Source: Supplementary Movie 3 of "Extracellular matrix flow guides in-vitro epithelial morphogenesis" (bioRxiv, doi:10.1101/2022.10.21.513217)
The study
The authors add Matrigel, diluted in growth medium, to confluent monolayers of human pluripotent stem cells, and use live imaging to ask how the extracellular matrix (ECM) and the epithelium behave and affect each other.

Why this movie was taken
It compares Matrigel over cells (left, "Cells") with Matrigel in a cell-free culture (right, "No cells"). White signal is FPs, 200 nm fluorescent particles mixed into the Matrigel (10% in the standard protocol) to make it visible; cells are not shown. The line is probably the ZO1-GFP reporter used for live imaging. The view appears to be a vertical (side) section with the culture surface at the bottom, but no label says so. The red label "Donut" is the authors'; it probably marks what the text calls a Matrigel toroid. Confocal; the printed clock (hh:mm) runs from 00:00 to 12:15, and the methods give 15 min intervals. Whether 00:00 is the moment of Matrigel addition is not stated. The scale bar has no printed length.

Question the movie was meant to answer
How do the particles in the Matrigel move and distribute over time, and does this differ between cultures with and without cells?

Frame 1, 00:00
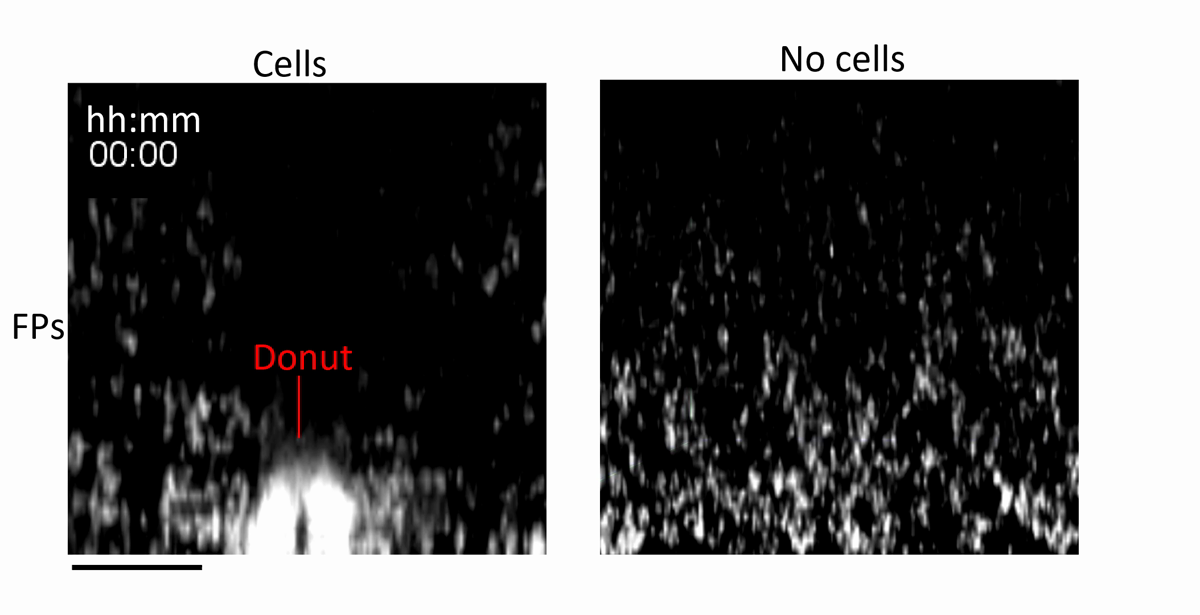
Matrigel is a basement-membrane extract, rich in laminin, collagen IV, nidogen and heparan sulfate proteoglycans, that assembles into networks on warming. Here it is diluted over a confluent human pluripotent stem cell epithelium, whose apical surface normally faces the medium while its basal integrins grip matrix beneath. Matrix arriving from above therefore gives these cells adhesive ligand on the "wrong" side. Cells could bind it and pull it together by actomyosin contraction or movement; without cells, only settling, diffusion and self-assembly should act. The 200 nm particles report matrix position as long as they stay embedded in it.

At 00:00 the two cultures already differ. Over cells, matrix is concentrated at the base in two dense, saturated lobes flanking a narrow, particle-poor gap, as expected if a vertical section cuts through a toroid. Sparser clumps lie beside it, and the region directly above is nearly empty. Without cells, fine particle clusters are spread across the whole width, denser toward the bottom, probably because they are settling, with no comparable focus.

So the toroid predates this clock, and its formation is not seen. Its presence only over cells suggests that they organise the matrix, but invisible cells leave the mechanism open. The movie can test whether the toroid keeps gathering matrix.

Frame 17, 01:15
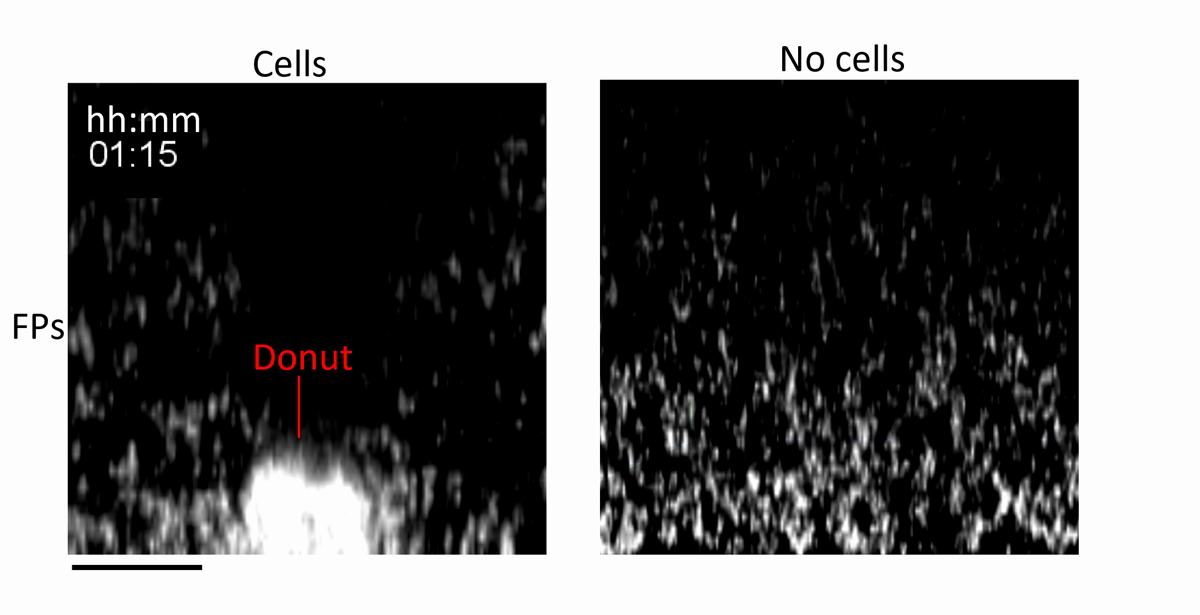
Over cells, the toroid takes in matrix that flows toward it along the base, and its section becomes one broad mass with about half as much dense area again. Basal clumps stream inward from both flanks; a bright outer one can be followed at about a quarter of the toroid's starting width per hour. At 00:15 a dense foot of matrix extends from the other flank along the base. By 01:00 it has been absorbed into a steep-sided body, wider and slightly taller than at the start. The central gap persists through 00:30, fades by 00:45 and is almost filled at 01:15, leaving a shallow dip on top. The cells are probably drawing bound matrix inward and compacting it, although the hole could also seem to close if the toroid shifted relative to the section or if saturation hid a remaining gap.

Without cells, nothing flows sideways and no focus forms, so passive self-assembly alone does not explain the gathering. Settling does continue there: upper clusters sink slowly while those at the base barely move, as expected if a soft gel is compacting under its own weight. The particle-poor region above the toroid persists, so the new material arrives mainly along the base.

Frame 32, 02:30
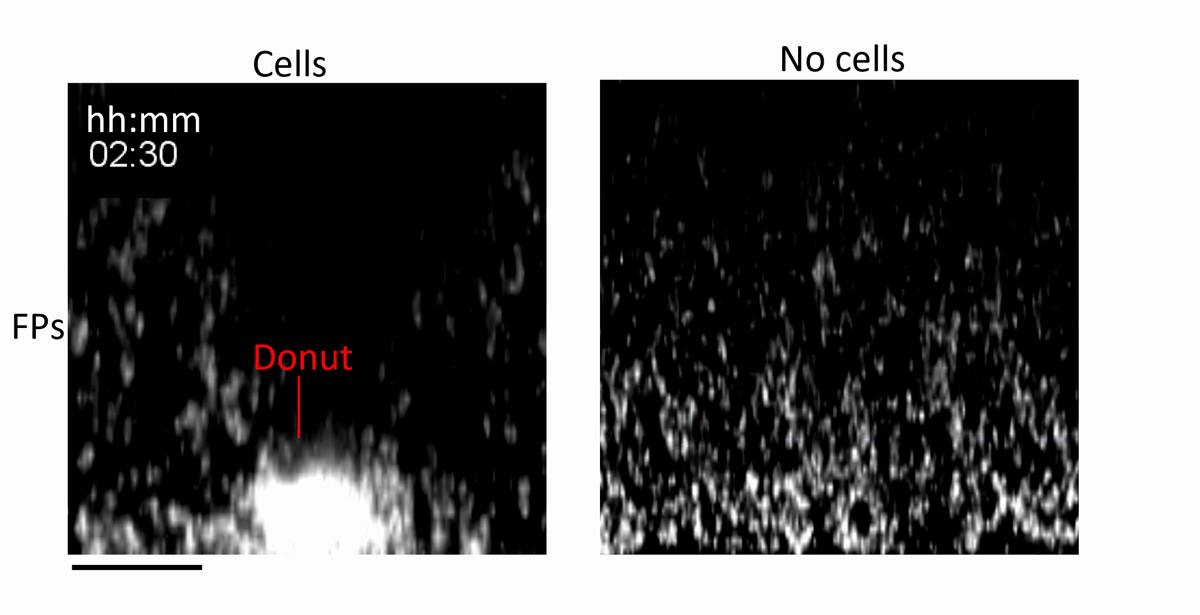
Over cells, the toroid now changes shape more than it grows, probably because matrix already gathered is being compacted and rounded. Its saturated core keeps about the same width and area, but the flat-topped, steep-sided body becomes a lower dome whose base narrows, surrounded by a dimmer fringe of matrix. The central gap was not finished at 01:15: it reappears as a thin slit at 01:30, leaves a trace at 01:45 and is absent from this section from 02:00. Saturation or a slight shift of the section could still hide a hole.

Matrix keeps flowing in meanwhile, but unevenly. On one flank the bright basal clump continues steadily inward at its earlier pace, still well short of the core. On the other, basal flow slows and the layer becomes thinner, while scattered clumps above it gather into a larger aggregate close to the toroid. That fits cells pulling on a connected network, though the link to the cells is a guess.

Without cells, clusters and a small round void near the base keep their sideways positions while the upper matrix goes on sinking slowly, so the sideways transport needs cells but settling does not.

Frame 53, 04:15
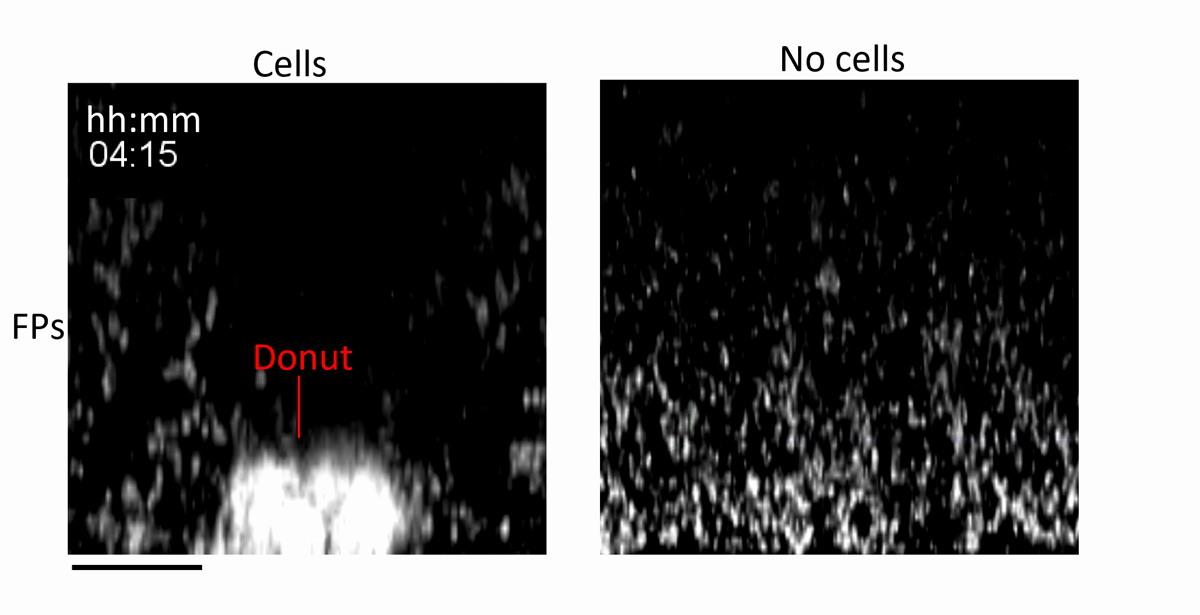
Over cells, the toroid is growing sideways again as cells probably continue to draw in nearby matrix. Its dense core broadens gradually from 02:30 to 03:45, then more abruptly by 04:15. On one flank the bright basal clump followed since the start keeps travelling inward; by 03:45 it has covered about seventy per cent of its original distance to the core, and by 04:00 it fades near the toroid's fringe, leaving bare base behind it. This is directed transport toward the toroid, although the last step into the saturated core cannot be seen. The basal layer on the other flank moves little and becomes patchier.

At 04:15 the body again resolves into two lobes, separated by an irregular, dimmer seam and a notch on top. The earlier loss of the gap was therefore not lasting closure in this section: the hole may have been hidden by saturation or lain outside the plane, or cells may have pulled the lobes apart. The abrupt change leaves a section shift possible.

The aggregate beside the toroid forms an arch around a particle-poor pocket, then breaks up instead of simply merging. Without cells, clusters and the basal void keep their sideways positions.

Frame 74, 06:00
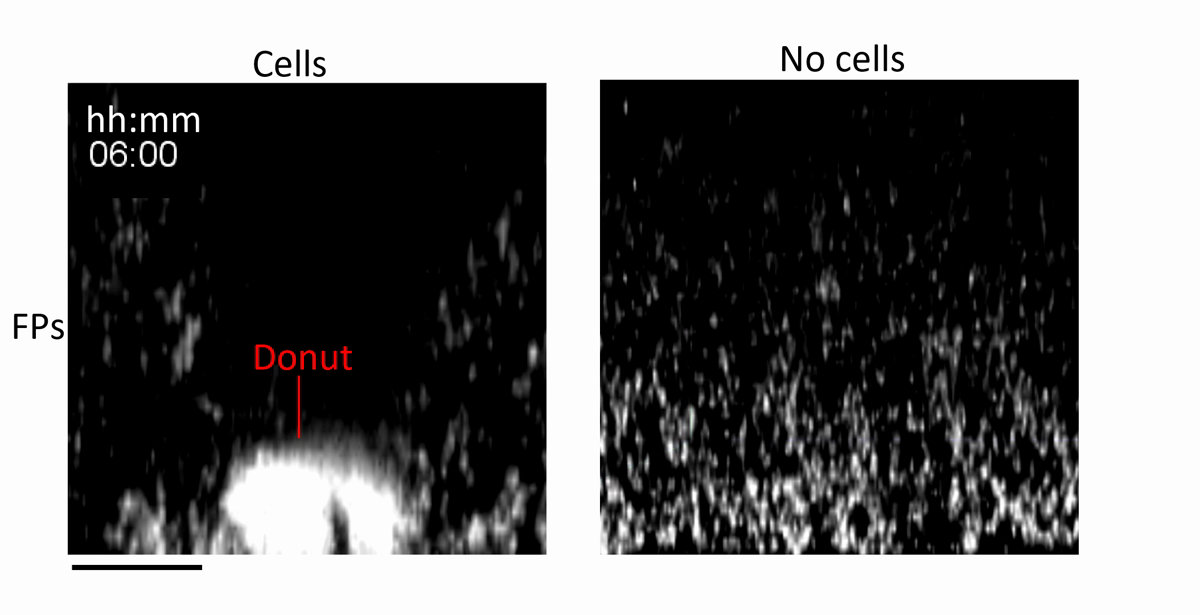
Over cells, the toroid closes across its top while keeping a hole at its base, so its section becomes an arch of matrix. A notch and basal slit at 04:30 form an almost continuous cleft by 04:45. The notch is still present at 05:00, but matrix bridges it by 05:15 and forms a smooth dome by 05:45, over a basal gap that is darker and broader at 06:00. The dense area rises by a tenth to a fifth by 05:15, partly because the body grows taller, then partly falls back, so modest growth accompanies the reshaping. The gap could hold cells that exclude particles, or just medium. The bridge may be real, or axial blur from a ring wall just outside the section.

The neighbouring arch, which I said broke up, is back at 04:30, reaching the toroid's shoulder. It then shrinks to a short spike that fades by 06:00. Basal matrix on that flank retreats toward the toroid until about 05:30, leaving bare base further out. On the opposite flank, a raised cluster sinks onto the bare base and begins to extend inward, so matrix from above may replenish the basal supply, though some could enter from outside the plane.

Without cells, there is no sideways flow and the basal void stays, so this remodelling still depends on cells.

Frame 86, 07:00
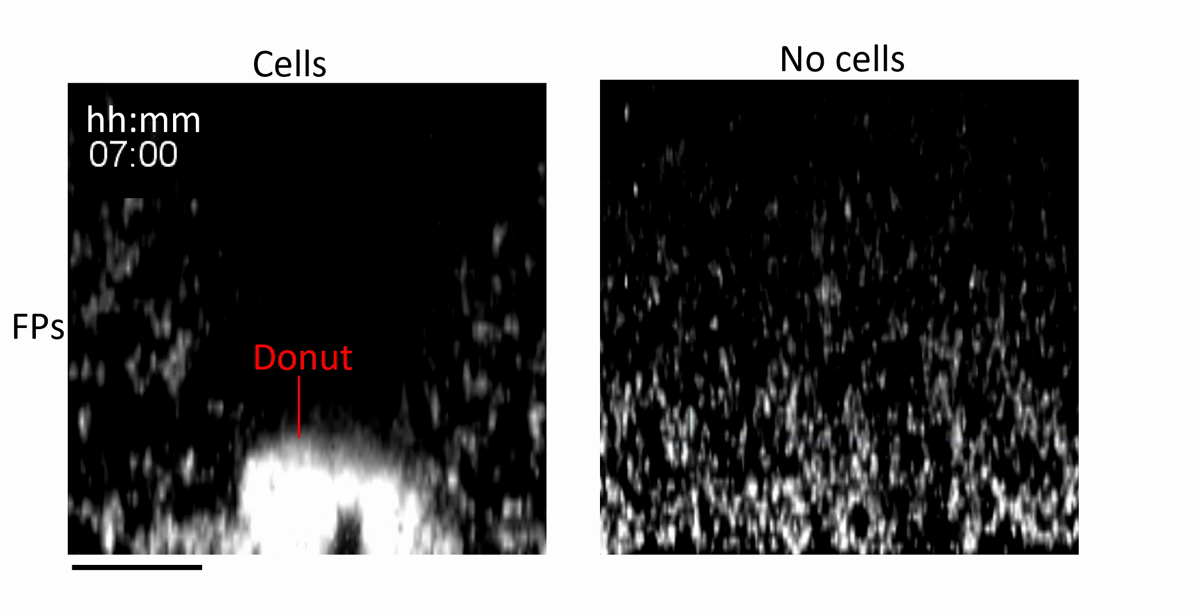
Over cells, the toroid keeps its arch while basal matrix streams in to join it and the cavity beneath remodels. The basal gap was a narrow slit reaching a little over halfway up the body at 06:00. By 06:45 it is about twice as wide and slightly lower, a blunter pocket under a thicker roof of matrix. Because the gap lasts the whole hour, it is more likely a real feature than a passing fluctuation. Cells pushing in from below could keep it open, but medium or a changing cut through the ring remains possible.

The core also moves gradually toward one flank at nearly constant width, while clumps on the trailing side do not follow, so simple stage drift is unlikely. Cells may be pulling unevenly. On the leading side, the layer that had settled onto the base advances between 06:00 and 06:45 until it meets the shoulder, so this is visible inflow. On the trailing side a low basal layer reconnects with the core by 07:00.

Scattered clumps also reappear on that trailing flank, so matrix moves into the section as well as toward the toroid; its loss from view alone cannot prove uptake. Without cells, the basal clusters and void remain fixed.

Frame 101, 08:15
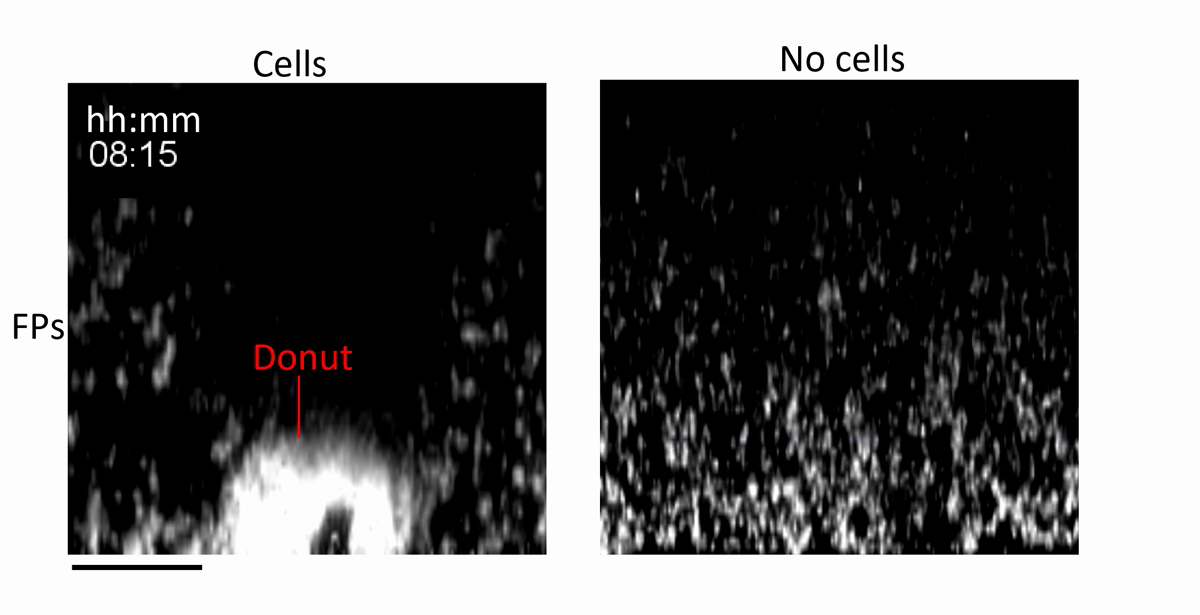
Over cells, the toroid is compacting around a persistent basal cavity, probably as cells tighten the gathered matrix, while inflow along the base falters. The core shifts back toward the flank that trailed before 07:00, so last hour's uneven pull was not a lasting direction. Neighbouring clumps higher up share some of this small shift, so bulk movement of the culture or section may contribute. The opposite flank retreats further than they do, mostly between 07:15 and 07:45, so that lobe narrows while the sloping roof evens into a dome.

The cavity grows taller by 07:15, then leans and widens at its base by 08:15, with faint specks inside. Its persistence supports a real compartment, but whether it holds cells or medium is still unknown.

On the newly leading side, the basal layer first rises into clumps, then becomes patchier as matrix forms a sloping foot against the toroid. Matrix there shows no net inward motion, and outer clusters on the opposite flank largely hold position until 07:45, so the earlier inflow is not constant. Without cells, the basal clusters and void remain in place.

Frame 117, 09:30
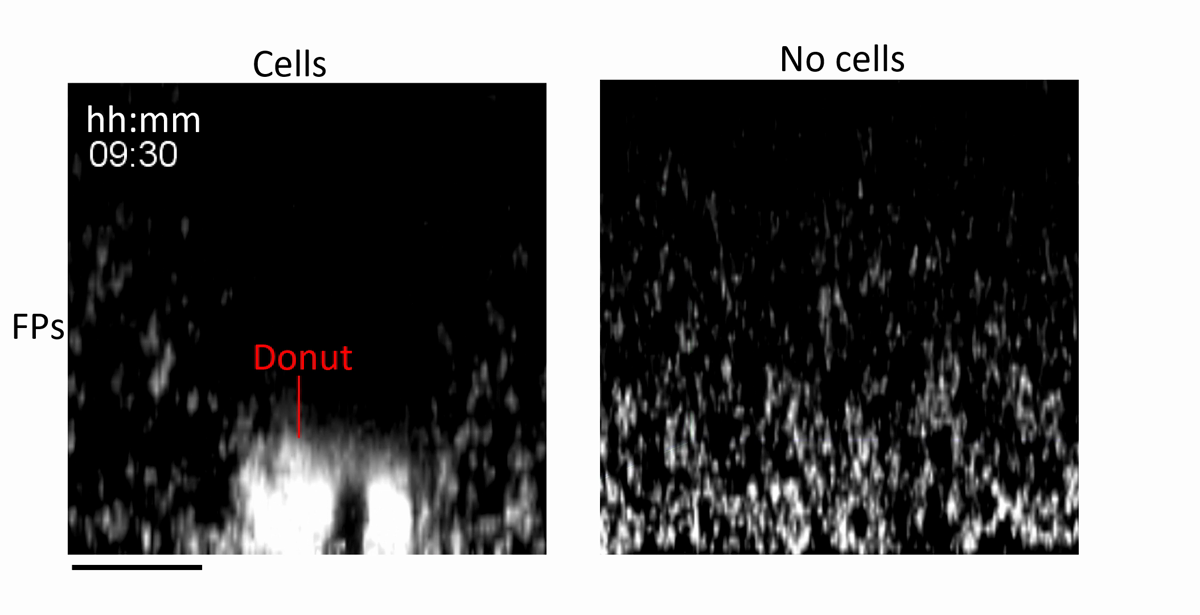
Over cells, the toroid opens again into two lobes of matrix, probably because cells shift matrix out of the roof or push up into the cavity beneath it. The leaning cavity rises to a peak by 08:30, becomes an upright slot by 08:45 and reaches higher by 09:30. Meanwhile the roof above it dims from saturated matrix to haze, some of which could be blur from ring walls outside the section. The core's overall width barely changes although its dense area falls by about a fifth, so the compaction I inferred at 08:15 did not continue; matrix is being redistributed, or the section now cuts nearer the hole.

Beside the broader lobe, inflow along the base resumes: clumps move visibly toward the toroid from about 09:00, while the basal layer and sloping foot thin. Beside the narrower lobe, upper clumps fade by 08:45 while lower ones become denser near the toroid, so matrix may be drawn down and inward there too. Clumps above the opposite flank hold position, arguing against simple drift.

Without cells, the dense lower clusters and void persist; only sparse upper particles vary.

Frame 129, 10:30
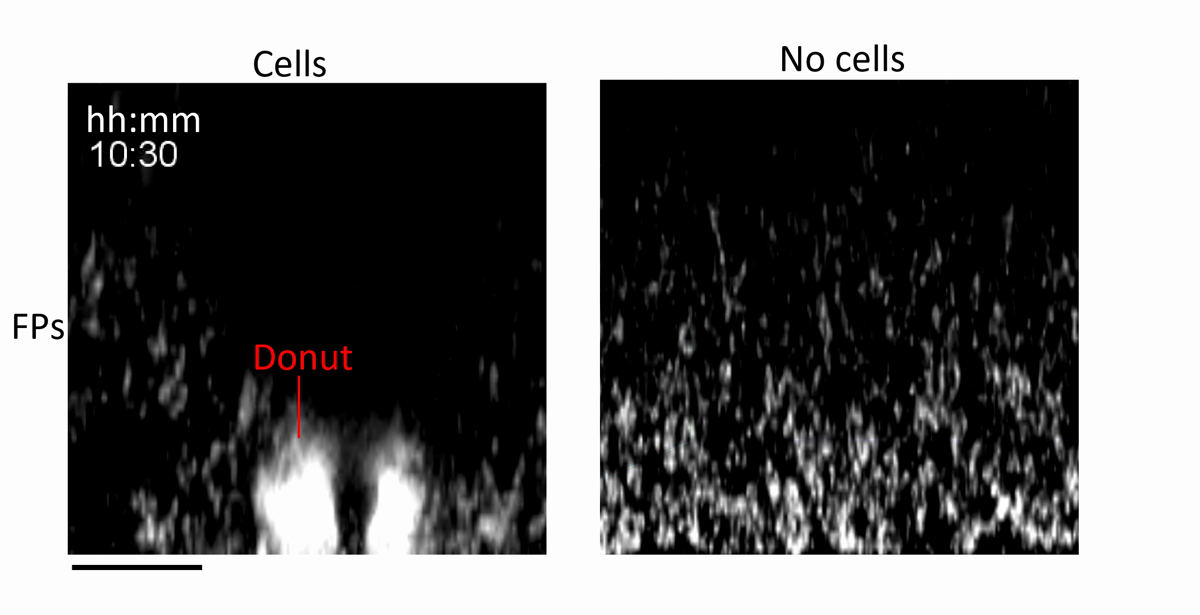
Over cells, the toroid is separating into two more equal lobes, probably because cells compact the broader one and move matrix out of the roof. The broader lobe's outer flank draws inward, mainly by 10:00, while the cavity's walls at mid-height barely move, so this is not simple drift. The narrower lobe widens slightly outward. By 10:30 the cavity is a tall cleft, somewhat narrower at its foot, with only thin haze across its top. Its growth upward continues the opening begun by 09:30, though the section could still be moving nearer the ring's centre.

Beside the broader lobe, inflow speeds up. Outer basal clusters travel toward the toroid at about half a core width per hour, leaving bare base behind them as the layer thins to a loose mesh. An upper clump there sinks slightly toward the toroid, and strands rise from the lobe's shoulder, strongest from 10:15. This fits tension in a connected network, but the upper clump does not enter the core.

Without cells, clusters hold until 10:15, then abruptly look finer at 10:30. The void remains and nothing gathers, so a small section or focus shift is likely.

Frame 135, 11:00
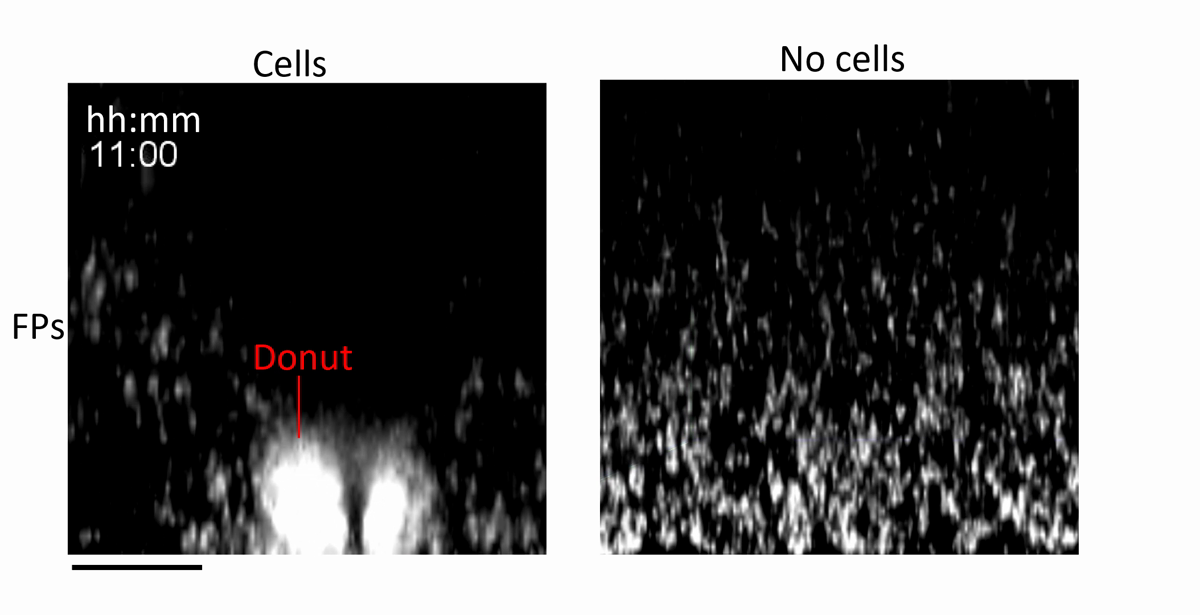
Over cells, the toroid's lobes draw together, probably as cells tighten matrix around the cavity, so the separation I described at 10:30 does not continue. The broader lobe's outer edge pulls inward by 10:45 while its inner edge advances slightly; the narrower lobe then loses core width from its outer side by 11:00, leaving the two unequal again. The cleft shrinks to a narrow slit, and hazy matrix thickens across its top. The wider fringe around a smaller core could mean that some matrix is loosening, or that the section now cuts nearer the ring wall.

The strand rising from the broader lobe's shoulder fades by 10:45. Below it, rapid inflow continues: the basal cluster moves toward the toroid from 10:30 through 10:45 to 11:00, and the bare base widens behind it. Clumps apparently thinning further out and appearing closer are therefore largely the same matrix being carried inward.

Without cells, fine detail changes again at 11:00 and the void is less distinct, but no focus forms. A small section shift may therefore affect both cultures.

